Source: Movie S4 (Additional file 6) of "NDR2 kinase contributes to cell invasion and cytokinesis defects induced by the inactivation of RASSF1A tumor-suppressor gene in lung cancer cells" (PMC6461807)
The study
The authors use siRNA in cultured human bronchial epithelial cells (HBEC-3) to remove the tumour suppressor RASSF1A, and test how this and the proteins NDR1/2, GEF-H1, RhoB and YAP bear on cell migration, invasion and cell division.

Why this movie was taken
It is the control for the live imaging of division. The cells received a non-silencing siRNA (siNeg); a companion movie shows cells given siRASSF1A. It is a single panel of greyscale transmitted-light images with a relief-like look; no fluorescent marker is mentioned. Cells were grown on glass-bottom dishes at 37 °C in 5% CO2 and filmed with a x20 or x60 objective. The methods give 2-min intervals, but the file has only 12 frames, about 6 distinct, so the real time between frames is unsure. No clock or scale bar is visible. A blue arrow is drawn on the first frame; its meaning is not stated.

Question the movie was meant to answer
How does cytokinesis proceed, from furrowing onwards, in a control cell?

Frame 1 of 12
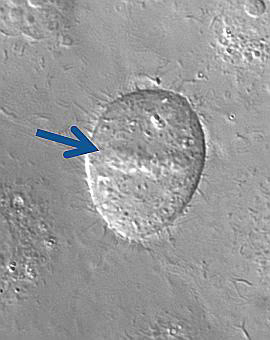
A human bronchial epithelial cell is in mid-mitosis, most likely at metaphase, and has not yet begun to divide its cytoplasm. It has rounded into a smooth oval while its neighbours stay spread and flat, and fine retraction fibres radiate from its margin, holding it to the sites where it was attached before rounding. No interphase nucleus is visible. Instead a band, shaded on one side and bright on the other, crosses the middle of the cell, as a chromosome plate seen edge-on would in relief contrast; without a DNA marker, early anaphase cannot be excluded. The spindle would then run along the cell's long axis. The arrow's tip lies inside the margin, at one end of this band, so it most likely marks the plate. The equatorial margin, where a furrow should form, is still convex.

In animal cells generally, once the chromatids separate, the spindle midzone and astral microtubules direct RhoA activation at the equator, with Ect2 as the main exchange factor (PMC6784142). Actin and myosin II then constrict the cortex down to an intercellular bridge, which is later cut. GEF-H1, another microtubule-linked Rho activator, may also contribute, and RASSF1A is the protein whose loss is being tested. This siNeg cell keeps its RASSF1A, so it sets the reference for furrowing and separation.

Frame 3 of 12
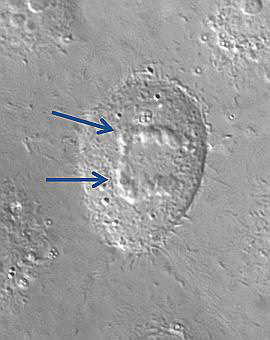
The cell has entered anaphase: its single band has become two roughly parallel bands, about a third of the cell's length apart, which are most likely the separating sister chromatids. This supports metaphase at the start, and each arrow now points to one set. In animal cells generally, APC/C-Cdc20 frees separase to cut cohesin; kinetochore fibres then shorten while midzone microtubules slide the poles apart. The cell is about a seventh longer along this axis, consistent with pole separation, although it is also slightly wider, so some flattening or a focus change may contribute. Finger-like projections from one set toward the equator are probably trailing chromosome arms.

Between the sets lies smooth cytoplasm with few granules, probably the spindle midzone, whose microtubules exclude organelles. The bright line joining the bands at one side is probably its edge, though a stretched chromosome arm cannot be excluded. The equatorial margin has not indented, so chromatid separation precedes visible furrowing here.

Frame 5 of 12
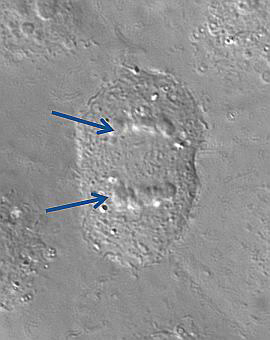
The cell is in late anaphase and is starting cytokinesis: its chromatid sets have moved farther apart, to about a third more than their earlier separation, and the cortex between them has begun to furrow. The cell has lengthened by about an eighth, and this gain is at least as large as the gain in distance between the sets, so spindle elongation probably contributes, although chromosome-to-pole movement cannot be separated from it without marked poles.

The furrow is one-sided so far. One equatorial margin now dips inward midway between the chromatid sets, while the opposite margin has only flattened. This position fits a cue from the spindle midzone, with RhoA driving actomyosin contraction, though neither is labelled. One-sided ingression is also known in the one-cell C. elegans embryo, where anillin helps to set it (PMC12013513); here adhesion or cortical tension may differ between the two sides, since fine fibres still extend from the cell near the indentation.

The bright line that joined the sets is gone, with no visible chromatin bridge remaining. A trailing arm may have retracted, or a spindle edge may have left focus.

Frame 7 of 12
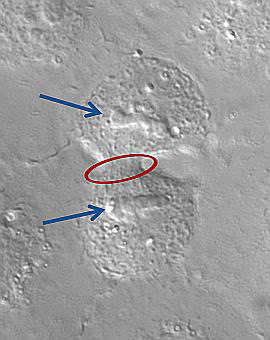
The cell is now well into cytokinesis: its equatorial cortex has pulled in to a waist about two-fifths of its previous width, lying inside the wider ellipse. Both visible margins have now indented, but the side that dipped first has travelled more than twice as far, leaving the waist off-centre. The probable engine is RhoA-driven actomyosin contraction, with this lopsidedness fitting uneven adhesion or cortical tension.

The chromatid sets have separated by roughly another sixth, less than their previous gain, while the cell has lengthened by about an eighth again. The cell's ends therefore moved apart by more than its chromatin did, so cell elongation continues while the furrow closes. In other dividing cells, such elongation helps to clear trailing chromatids from the cleavage site (PMC5569077), and here the chromatin lies well clear of the furrow. Faint lengthwise striations cross the waist; they may be midzone microtubule bundles being gathered together, although image compression makes this uncertain.

Each set is still a compact band without a clear nuclear outline, and cytoplasm still joins the daughters broadly, so no narrow intercellular bridge has formed.

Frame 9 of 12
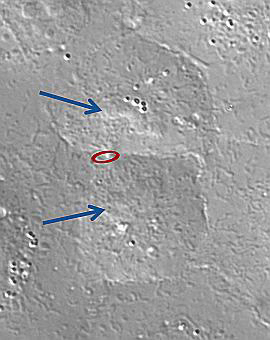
The two daughters are now in late cytokinesis: the furrow has closed to a narrow connection, and both cells are flattening back onto the dish. The marked zone is only a little over half as wide as the previous waist and contains a much narrower bright streak, probably the intercellular bridge with midzone microtubules packed into a midbody. It lies well off-centre, away from the side that furrowed deepest, as the lopsided ingression predicted. Whether it is still open or already cut cannot be told here.

The open wedge between the daughters on the deep side is gone. A sharp border now runs from the bridge to the outer edge, so the cells have probably spread into contact there rather than the furrow regressing. Their relief is fainter and their margins reach outward, which fits falling cortical tension and renewed adhesion at mitotic exit. The focal plane may also have moved, but granules in the neighbours stand out more strongly here, so the fading is not a general loss of contrast. In other cultured cells, daughters re-spread along retraction fibres into their mother's old footprint (PMC7614879).

The compact chromatid bands have given way to, at most, a faint oblique patch beside the arrow in one daughter. Chromatin is probably decondensing into new nuclei, although flattening also lowers contrast and no nuclear outline is clear.

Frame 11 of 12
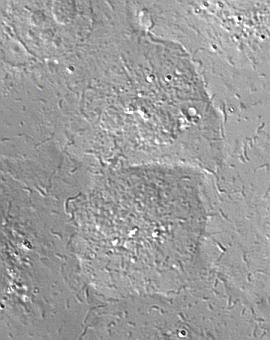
The daughters have finished furrowing and are returning to a spread, interphase-like state, staying side by side. The border between them persists along the side that furrowed deepest, which supports cell contact rather than furrow regression: the control cell has not become one binucleate cell. Their margins are flatter and more irregular, and the pair has lengthened only a little further. One daughter has a ruffled outer margin drawn to a point at the end farthest from its sister; the sister has a small curled fold on the bridge side and a thin, smooth fringe on the other. These probably reflect Rac- and Arp2/3-driven actin remodelling and renewed adhesion.

Where the bridge lay, the compact streak is replaced by short, crumpled folds. These may be a bridge remnant or membrane ruffles, so abscission cannot be confirmed. In HeLa cells the bridge microtubules are cut on average about 90 min after furrowing, and the membrane later still (PMC10908825).

No compact chromatid bands remain. Granules outline a rough oval in one daughter, perhaps a re-forming nucleus, but no clear envelope is visible.

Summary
One RASSF1A-retaining bronchial epithelial cell divides into two daughters over six distinct images, each held for two frames. Without a clock, the order is firm but rates are not; nominal 2-min spacing is unverified. At frame 1 the rounded cell, held by retraction fibres, carries a single band, most likely the metaphase plate. By frame 3 anaphase has split it into two sets around granule-poor cytoplasm, probably the spindle midzone, while the equatorial cortex is still smooth. By frame 5 the cortex dips on one side; by frame 7 both sides have indented unequally, leaving an off-centre waist about two-fifths of the previous width. From frame 1 to frame 7 the cell lengthens by about an eighth at each step, while the gain in chromatid separation shrinks. By frame 9 the daughters join only through a narrow off-centre zone, are flattening, and meet along a new border. By frame 11 they are spread and still adjoining. In animal cells generally, midzone and astral microtubules position RhoA, which drives actomyosin constriction; falling cortical tension and renewed adhesion then allow re-spreading. None of these molecules is labelled here.

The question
In this control cell, furrowing follows chromatid separation, starts between the two sets on one side, then involves both margins and narrows without visible regression, leaving two spread daughters. The movie answers this partly. Frames 3, 5 and 7 show onset and ingression clearly; frame 9 supports closure to a narrow bridge, and the lasting border in frame 11 argues against a binucleate outcome. Abscission is not resolved: the bridge gives way to crumpled folds that could be a remnant or ruffles. Duration cannot be measured reliably, and one unlabelled cell cannot show what RASSF1A contributes. The cell in the companion siRASSF1A cytokinesis movie also cleaves into two daughters, so any difference in rate or success needs timed comparison of many cells.

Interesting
1. The furrow closes lopsidedly, leaving the presumed bridge near the side that furrowed less (frames 5–9). Adhesion or cortical tension may differ between the sides. The asymmetry is clear; its cause is a guess. The companion siRASSF1A cell also furrows more deeply on one side, so lopsidedness alone does not separate the conditions. Live RhoA and myosin II reporters on symmetric and asymmetric adhesive micropatterns would test the cause.

2. The daughters appear to meet along the deep side while a narrow bridge probably remains (frame 9), and the border persists (frame 11). They may build a junction before abscission, keeping epithelial contact. Confidence is moderate for contact, low for a junction. E-cadherin, membrane and midbody markers, with calcium chelation, would show the order and dependence.

3. A bright line joins the chromatid sets on one side in frame 3 and is gone by frame 5. It could be a trailing chromosome arm that resolved before furrowing deepened, or only a spindle edge. Confidence is low. Fluorescent H2B and tubulin would separate these; staining for PICH would test for an ultrafine DNA bridge, which relief contrast cannot show.

